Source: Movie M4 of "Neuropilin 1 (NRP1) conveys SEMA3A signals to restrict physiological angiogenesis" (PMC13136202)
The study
The authors remove or reduce the two zebrafish neuropilin 1 proteins, Nrp1a and Nrp1b, and test how this affects blood vessels in the embryo trunk, in particular the intersomitic vessels (ISVs). They also study the secreted guidance cue Sema3a and cultured human endothelial cells.

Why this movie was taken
It belongs to a live time-lapse comparison of control and double mutant embryos; this one is taken to be a double mutant with nonsense mutations in both nrp1a and nrp1b. Tg(kdrl:mCherry) labels endothelial cells red and Tg(fli1a:nEGFP) labels endothelial nuclei green; overlap can look yellow. Single panel, maximum-intensity projections of confocal z stacks through the trunk. According to the paper, imaging starts at 26 hours post fertilisation. The printed clock (h:min:s) runs from 0 to about 14 h 8 min over 80 frames, so roughly 11 min per frame. Scale bar 20 µm.

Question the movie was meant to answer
Without Nrp1a and Nrp1b, how do the ISVs grow, and how do endothelial cell divisions and cell entry contribute to the number of cells in each vessel?

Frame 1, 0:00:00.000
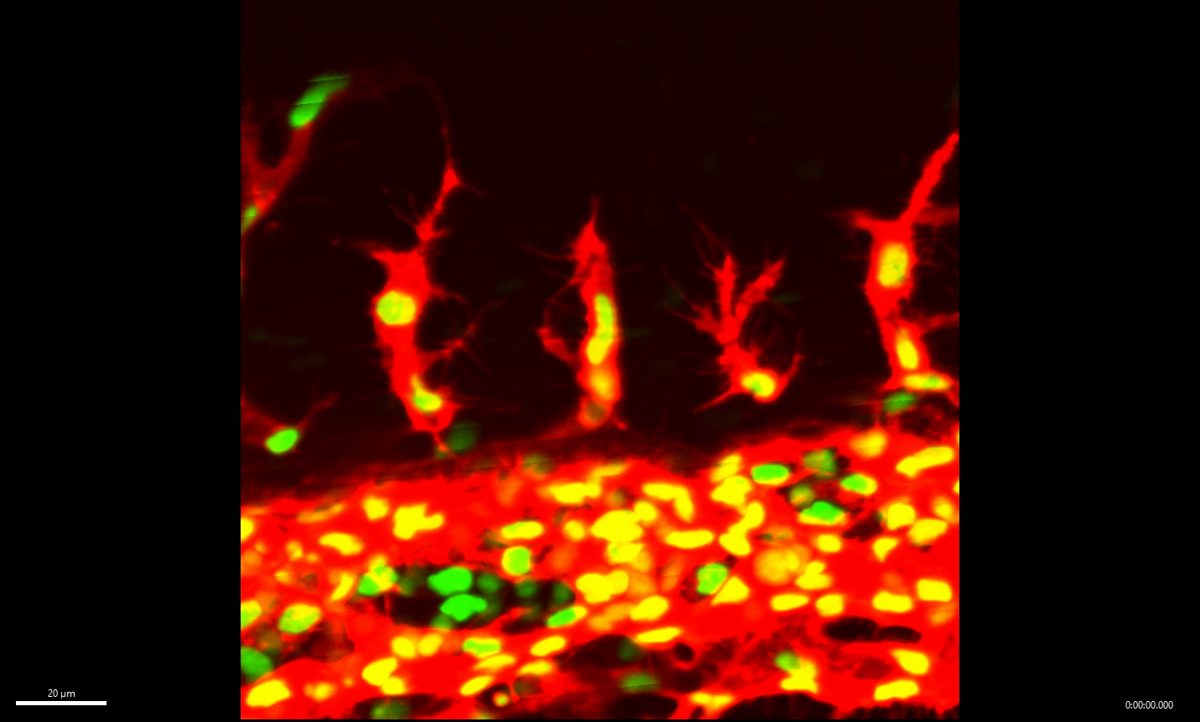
Intersomitic vessels (ISVs) are sprouting from the dorsal aorta, a dim strip just beneath their roots; the crowded endothelial band below it is probably mostly venous. In normal embryos, Vegfa draws a leading tip cell dorsally between the somites, stalk cells follow, and neighbouring tips join above the neural tube as the dorsal longitudinal anastomotic vessel. A sprout gains cells by division within it or by migration from the aorta. Neuropilin 1 is a co-receptor that can support Vegf receptor signalling and, with plexins, response to Sema3 cues, so losing both Nrp1 proteins could affect advance, guidance or cell supply. The nuclear fli1a reporter lets each cell be counted, and kdrl:mCherry shows its shape.

At the start, the sprouts are strikingly uneven. One is short, with a single clear nucleus near its base and a forked, filopodia-rich front, while its neighbours stand taller with about two or three nuclei each. Because it lags vessels on both sides, the head-to-tail timing of sprouting alone does not explain the difference. Filopodia also project sideways, so these mutant cells are still actively probing. Dorsally, a thin process arches between the two sprouts at one end, probably an early anastomosis. Whether the laggard is delayed or stalled cannot yet be judged.

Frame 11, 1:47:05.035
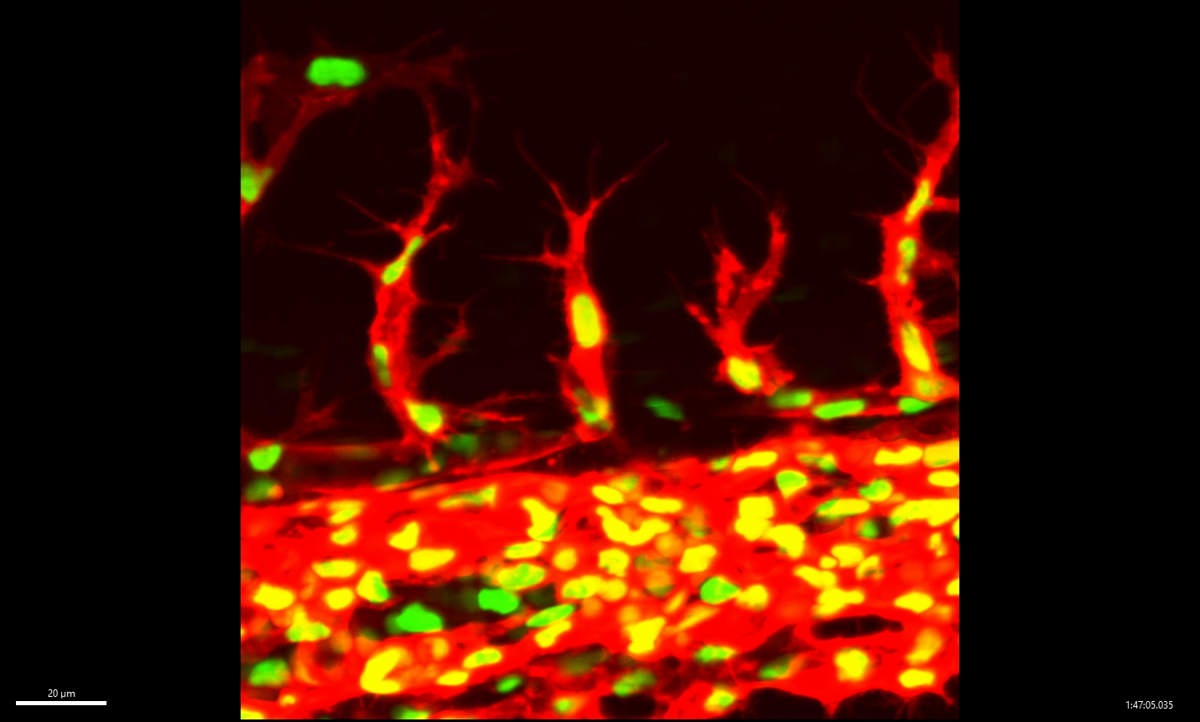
Two sprouts gain cells by division, so endothelial cells still complete mitosis, presumably without Nrp1a and Nrp1b. In the tall sprout beside the laggard, the upper cell swells and its nuclear EGFP spreads through the cell body by about 21 to 32 min, as expected when the nuclear envelope breaks down. By 54 min it is a pair of daughter nuclei. The sprout under the dorsal arch follows, its round upper nucleus dispersing at about 43 min and replaced by two by 64 min. The upper daughter then stretches into the narrow neck, probably being carried toward the front.

The laggard still has one clear nucleus. It extends its two branches modestly, so it is slow rather than immobile. Fli1a-positive nuclei and a kdrl-positive strand become clearer beneath its base, probably the aortic roof, but none is seen entering. The sprout between does not divide and advances mainly by thin filopodia. A second nucleus does become distinct at its root within about 20 min; it could be a cell just entering from the aorta or one that was already there, deeper. At the arch, the neighbouring vessel's nucleus shifts along the dorsal bend as its process broadens, consistent with a forming connection.

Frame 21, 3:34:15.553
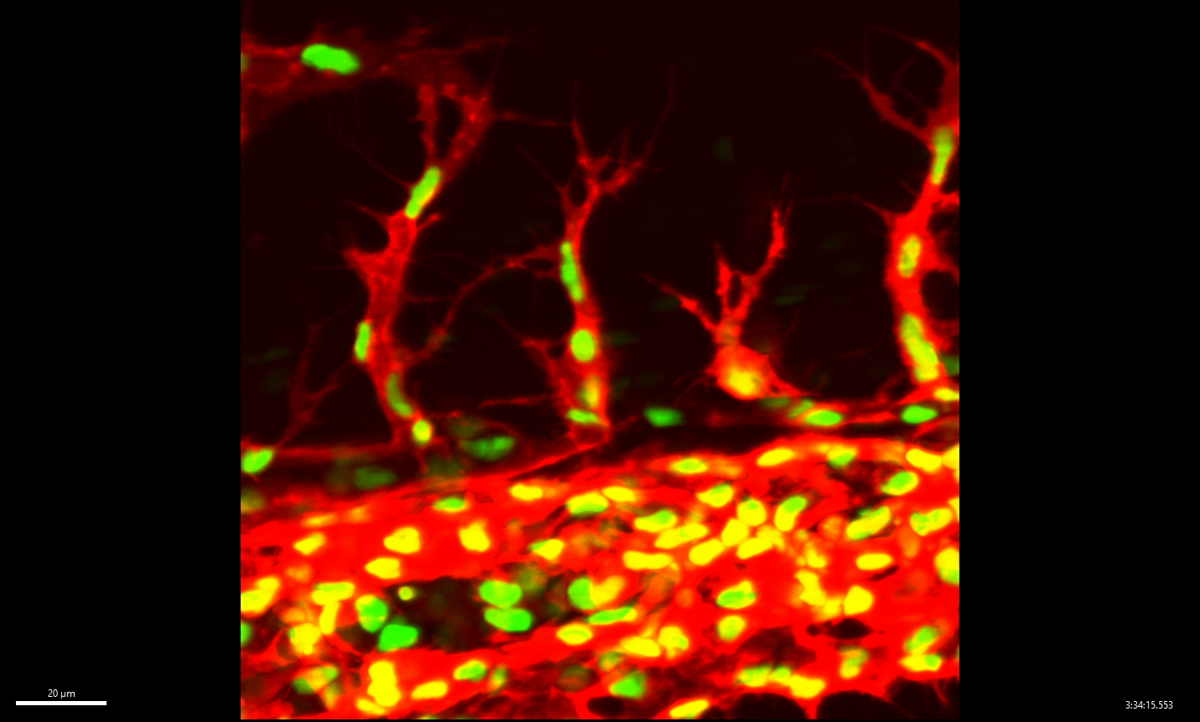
Division is now adding cells across the sprouts, so their unevenness is not explained by a general mitotic block. In the sprout between the arched vessel and the laggard, the large nucleus loses its boundary at about 1:58 and resolves into two by 2:19. The upper daughter elongates and moves dorsally, so division also supplies a cell nearer the front. The basal cell beneath the arch follows: its nuclear EGFP spreads into the stalk from about 2:51, and by 3:13 a dim, stretched nucleus lies in the stalk with a small, compact one at the base. These are probably unequal daughters, though the compact one could be a condensed nucleus.

The laggard's lone cell finally rounds up with EGFP throughout its body, suggesting mitotic entry; its branches have barely advanced. The arched sprout's front now meets the dorsal process. Lower down, it and the sprout beside it each send a lateral process toward the other. These meet as a thin strand at about 1:58, and by 2:51 they form one thicker bridge that is still there at 3:34. Endothelial cells are thus joining across the intersomitic space, perhaps because a repulsive guidance signal is weakened. No cell is clearly seen entering from the aorta.

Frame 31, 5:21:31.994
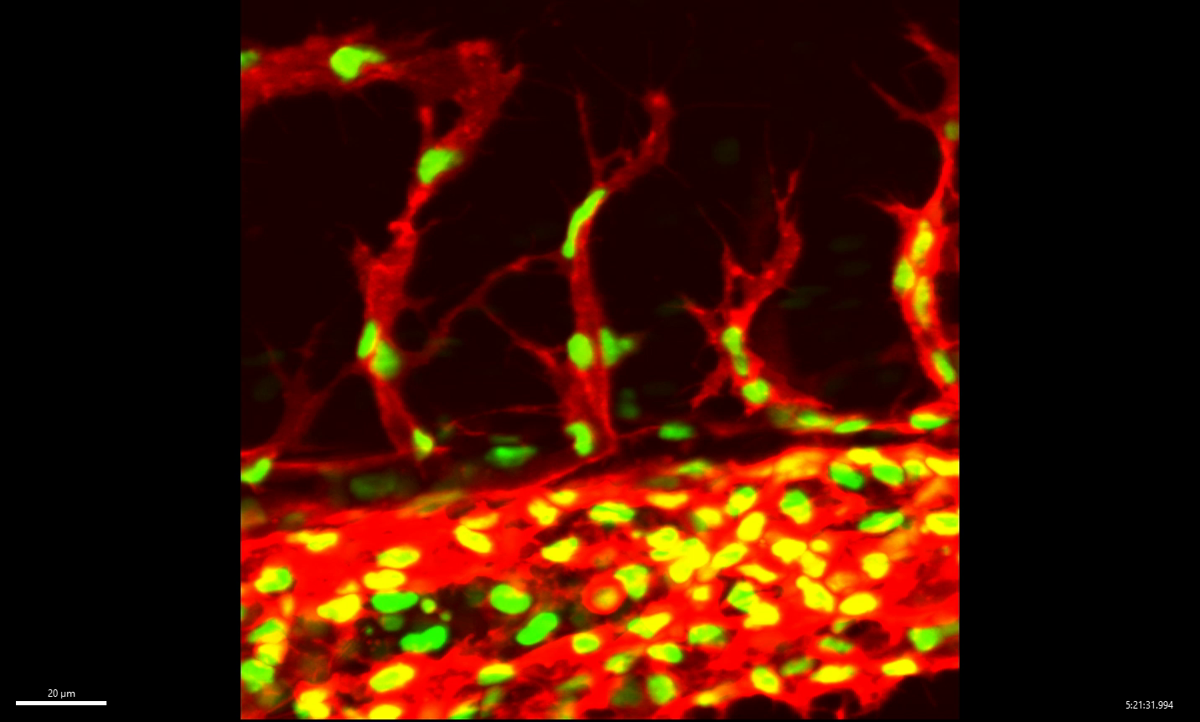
The laggard finally gains a cell by division: the rounded cell stretches out again, and by about 4:40 one nucleus sits in the stalk and another at the base. The upper daughter then moves dorsally as the stalk lengthens, but its front still trails the neighbours. Division therefore came late here, and whether it will restore advance is unclear.

The sprout under the arch broadens into the dorsal process as its leading nucleus climbs, consistent with a stabilising anastomosis. Its compact basal nucleus persists and lengthens, so a daughter cell is now likelier than a dying one. The other probable daughter migrates up to its neighbour. The lateral bridge to the next sprout lasts throughout, and a second forms on the vessel's other side, where a dim process rising from the aorta reaches its stalk by about 3:45 and stays.

In that next sprout, the leading nucleus elongates and advances behind a thickening tip. Its root supplies the stalk: one of two nuclei packed there climbs about 8 µm between 5:00 and 5:11 and comes to lie beside the stalk nucleus, bulging outward. So cells also move up from the base, though no crossing from the aorta is seen. The sprout beyond the laggard gains a cell by a basal division between about 3:56 and 4:28.

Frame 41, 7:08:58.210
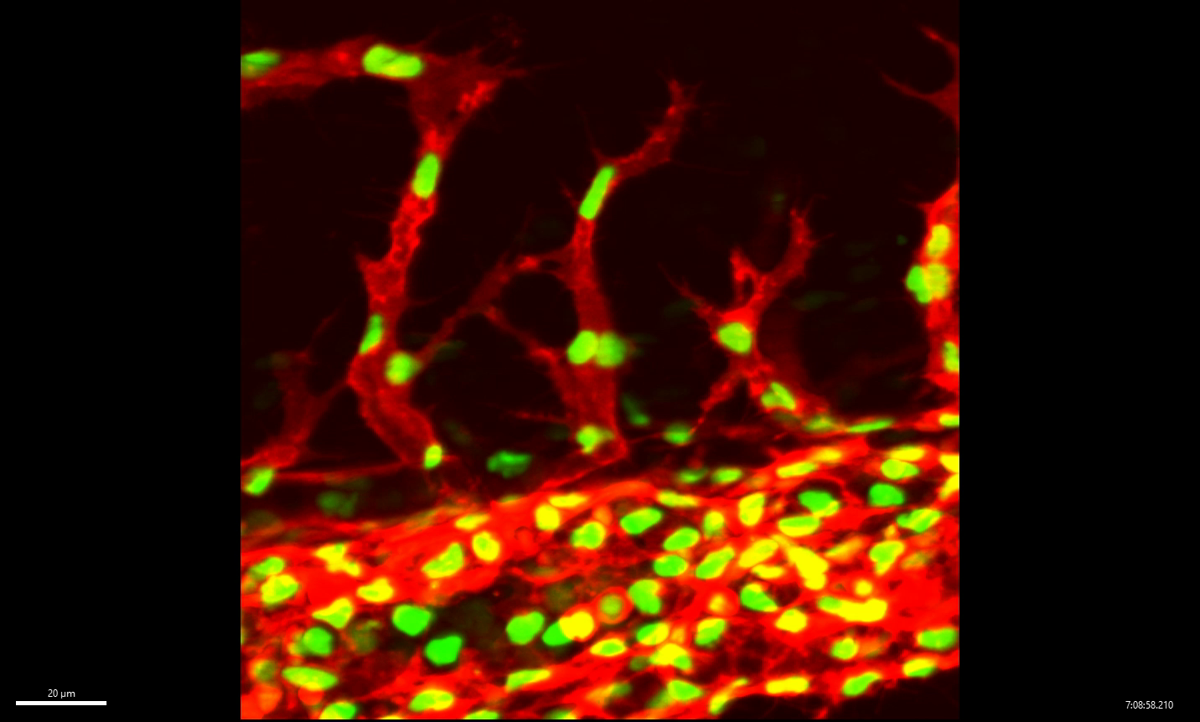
The sprouts shift from adding cells to rearranging those they have: no clear division occurs within them, and no cell is seen entering from the aorta. The laggard shows that a second cell has not restored its growth. Its daughters separate, the upper one staying at the branch point while the lower one slides along the base, and the branched front gains no height as its long filopodia shorten. Limited cell number alone therefore does not explain the delay; weak forward drive or poor guidance is probably involved.

The neighbouring tall sprout drops its second leading branch, and its front nucleus climbs modestly behind the remaining one. The cell that rose from its root rounds up against the stalk nucleus, so the two share one level of a widening stalk. Both lateral links of the arched vessel persist. The one to this sprout thickens, and a nucleus of the arched vessel bulges toward its root, perhaps beginning to enter it. The arched vessel's leading nucleus stops climbing, as expected once its tip is connected, while its lower stalk widens, possibly with early lumen formation.

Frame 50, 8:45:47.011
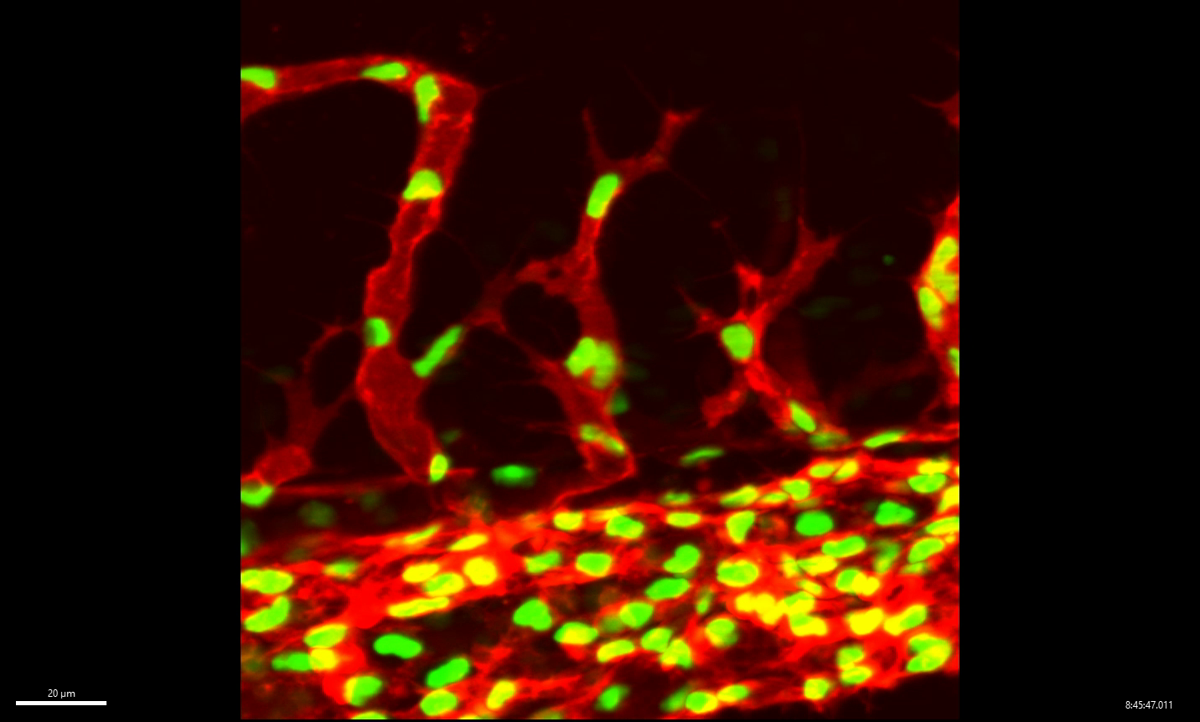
The arched vessel is now maturing into a tube and gaining a cell from above. In the dorsal connection, nuclear EGFP disperses by about 7:30, and two daughter nuclei have separated by 7:52. One stays in the dorsal vessel while the other rounds the bend and lies within the top of the ISV by 8:46. Division outside an ISV, followed by entry through its dorsal junction, can therefore change its cell count. Separate pockets open between sharper walls along the upper stalk, which is about 11 to 12 µm wide by 8:46, probably as a lumen forms piecemeal.

Lower down, the bulging nucleus elongates and moves off the stalk into the lateral bridge, supporting the earlier suspicion that a cell is entering it. This link is thus becoming cellular, perhaps an ectopic connection, at the stalk's expense.

The neighbouring sprout re-forks but gains no height, and the two nuclei in its mid-stalk overlap without separating. The laggard stays stalled, pulling its thin basal process into a stub; neither sprout visibly gains a cell from the aorta.

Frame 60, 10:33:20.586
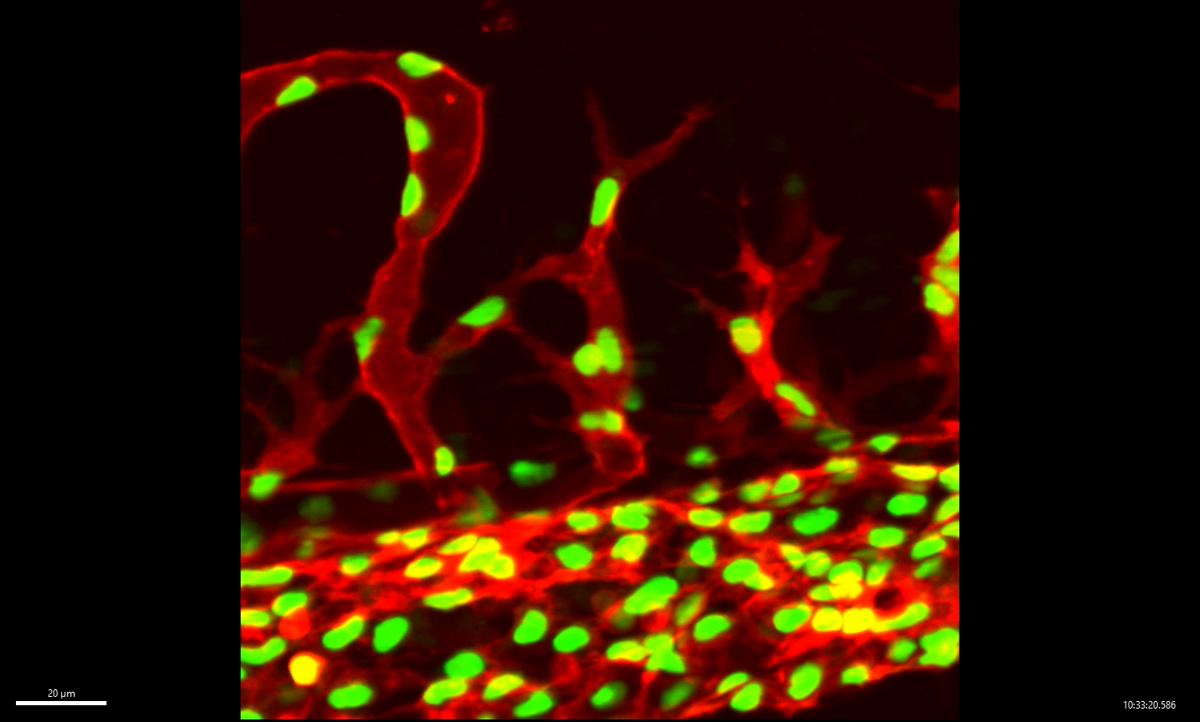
The arched vessel is inflating into a wide tube as its endothelial cells keep shifting from the dorsal vessel toward the ISV. Its upper part widens steadily, from about 11 to 12 µm at 8:46 to about 17 µm by 10:33, with clean walls and nuclei flattened along the inner curve, as expected if a lumen expands under fluid pressure. The cell that entered from above moves further down and stays, and its dorsal neighbours follow toward the bend. The stalk remains much narrower toward the aorta, so the dilation may be fed dorsally; flow itself is not shown.

The cell in the lateral bridge moves well away from the stalk toward the neighbouring sprout while the bridge's root widens into a funnel, so the link may be opening from the arched vessel's side.

The neighbour's front still does not advance, although its paired nuclei now resolve as two. The laggard thickens its stalk and shrinks its side stub without climbing; its lower cell moves back toward the upper one, their nuclei closing from about 21 to 16 µm apart. Neither visibly divides or gains a cell from the aorta, so the sprouts' fates diverge further.

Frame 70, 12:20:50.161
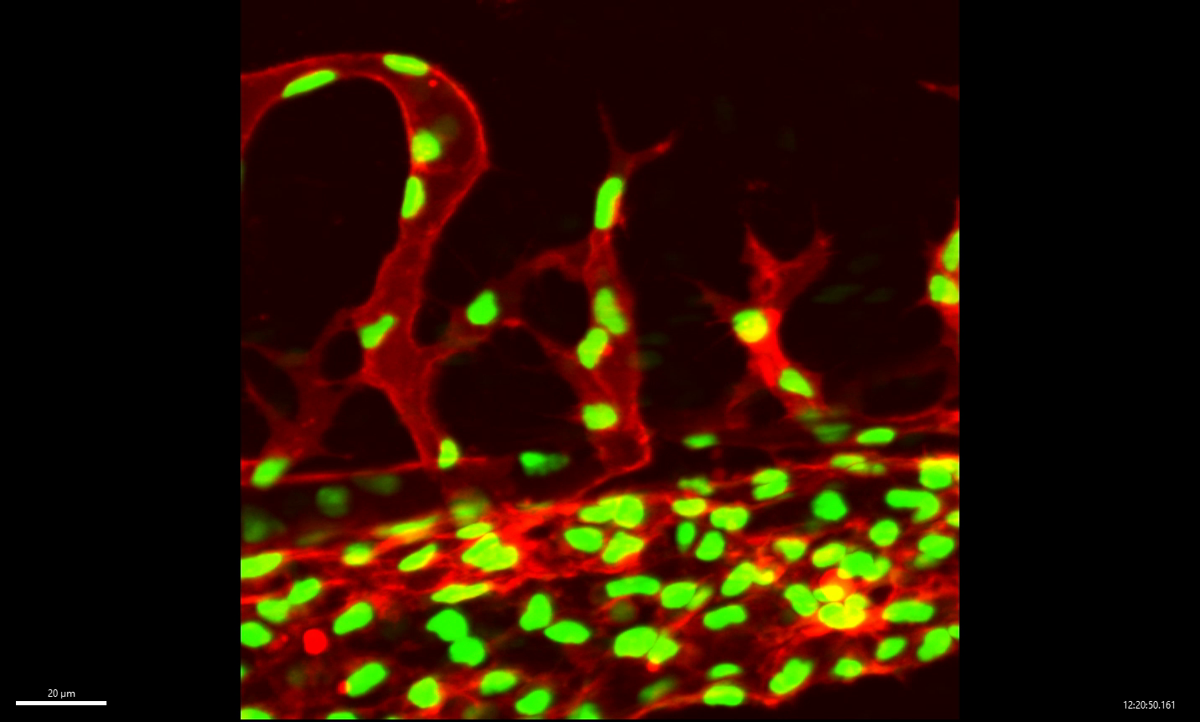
The sprouts are mostly consolidating: none visibly divides or gains a cell from the aorta, and the unconnected fronts still fail to advance. The neighbouring sprout instead spreads its cells along its axis. Its paired nuclei separate by about 11:27, the upper one sliding dorsally, while its front shortens both branches and its leading nucleus holds position. The cell that climbed from the root thus stays in the stalk as one of its members. Cells can move within the stalk without extending the vessel, pointing to a weak or misdirected front.

The bridge cell stops roughly midway and rounds, so its transfer is incomplete. Rounding might precede division, but its nucleus stays intact.

The arched vessel's upper tube holds its width at about 17 µm, so its inflation has reached a plateau, while the dorsal vessel that joins it thins from about 10 to 7 µm. A dim nucleus appears beside an upper one, perhaps on the far wall rather than newly arrived. The laggard keeps two cells and a short fork, its side stub nearly gone, so its delay now looks like a lasting stall.

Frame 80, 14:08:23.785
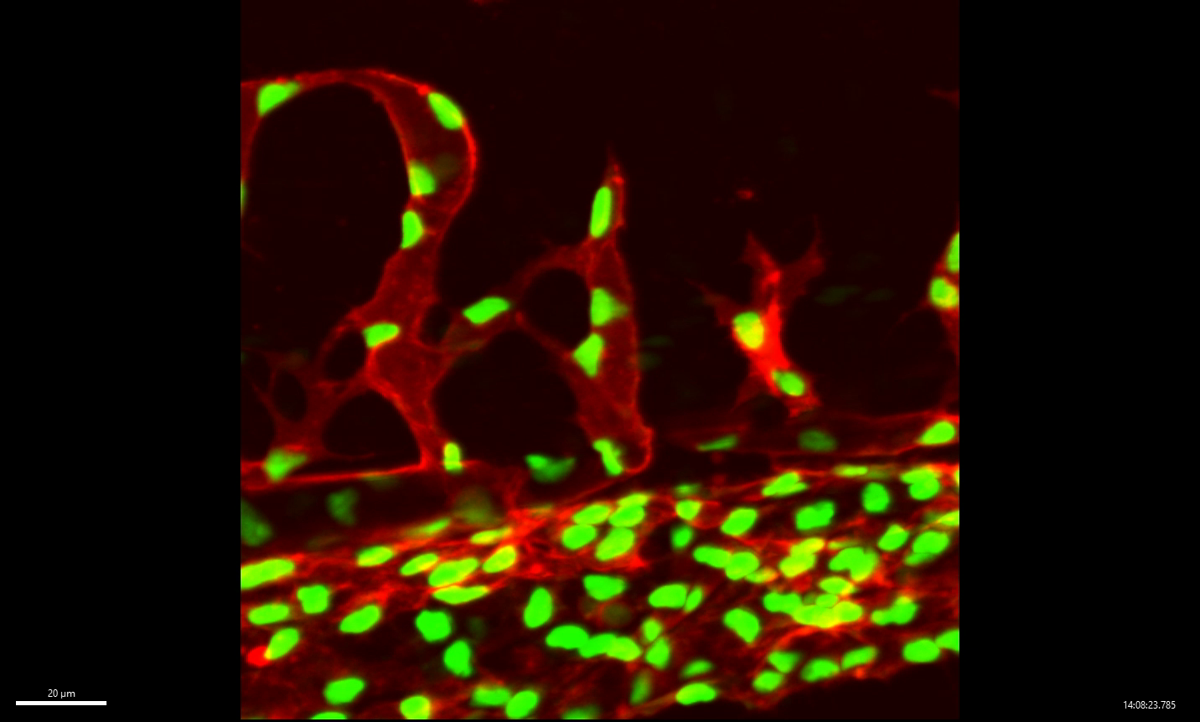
By the end of the recording, about 40 hours post fertilisation, connected and unconnected sprouts have clearly diverged. The arched vessel keeps its wide tube and continues to draw cells from above: the two dorsal nuclei move apart, one rounding the bend onto the shoulder of the ISV, while the two nuclei below it shift modestly toward the aorta. Movement through the dorsal junction therefore recurs without a new division. Between the parting nuclei the dorsal vessel thins to about 5 µm, so the connection that supplied these cells may be narrowing.

The neighbouring sprout loses both front branches, its front drawing back about 6 µm to one short point, as its stalk broadens between sharper walls, probably opening a lumen. Its basal nucleus slides ventrally and bends into the junction with the aorta, so this stalk may be about to lose a cell there, although exit is not shown. The bridge cell lengthens again without dividing, making its rounding a pause rather than mitosis.

The laggard holds its two cells and height as its basal contact thins; the projection cannot prove detachment. Division clearly persists without Nrp1a and Nrp1b, but it does not guarantee advance.

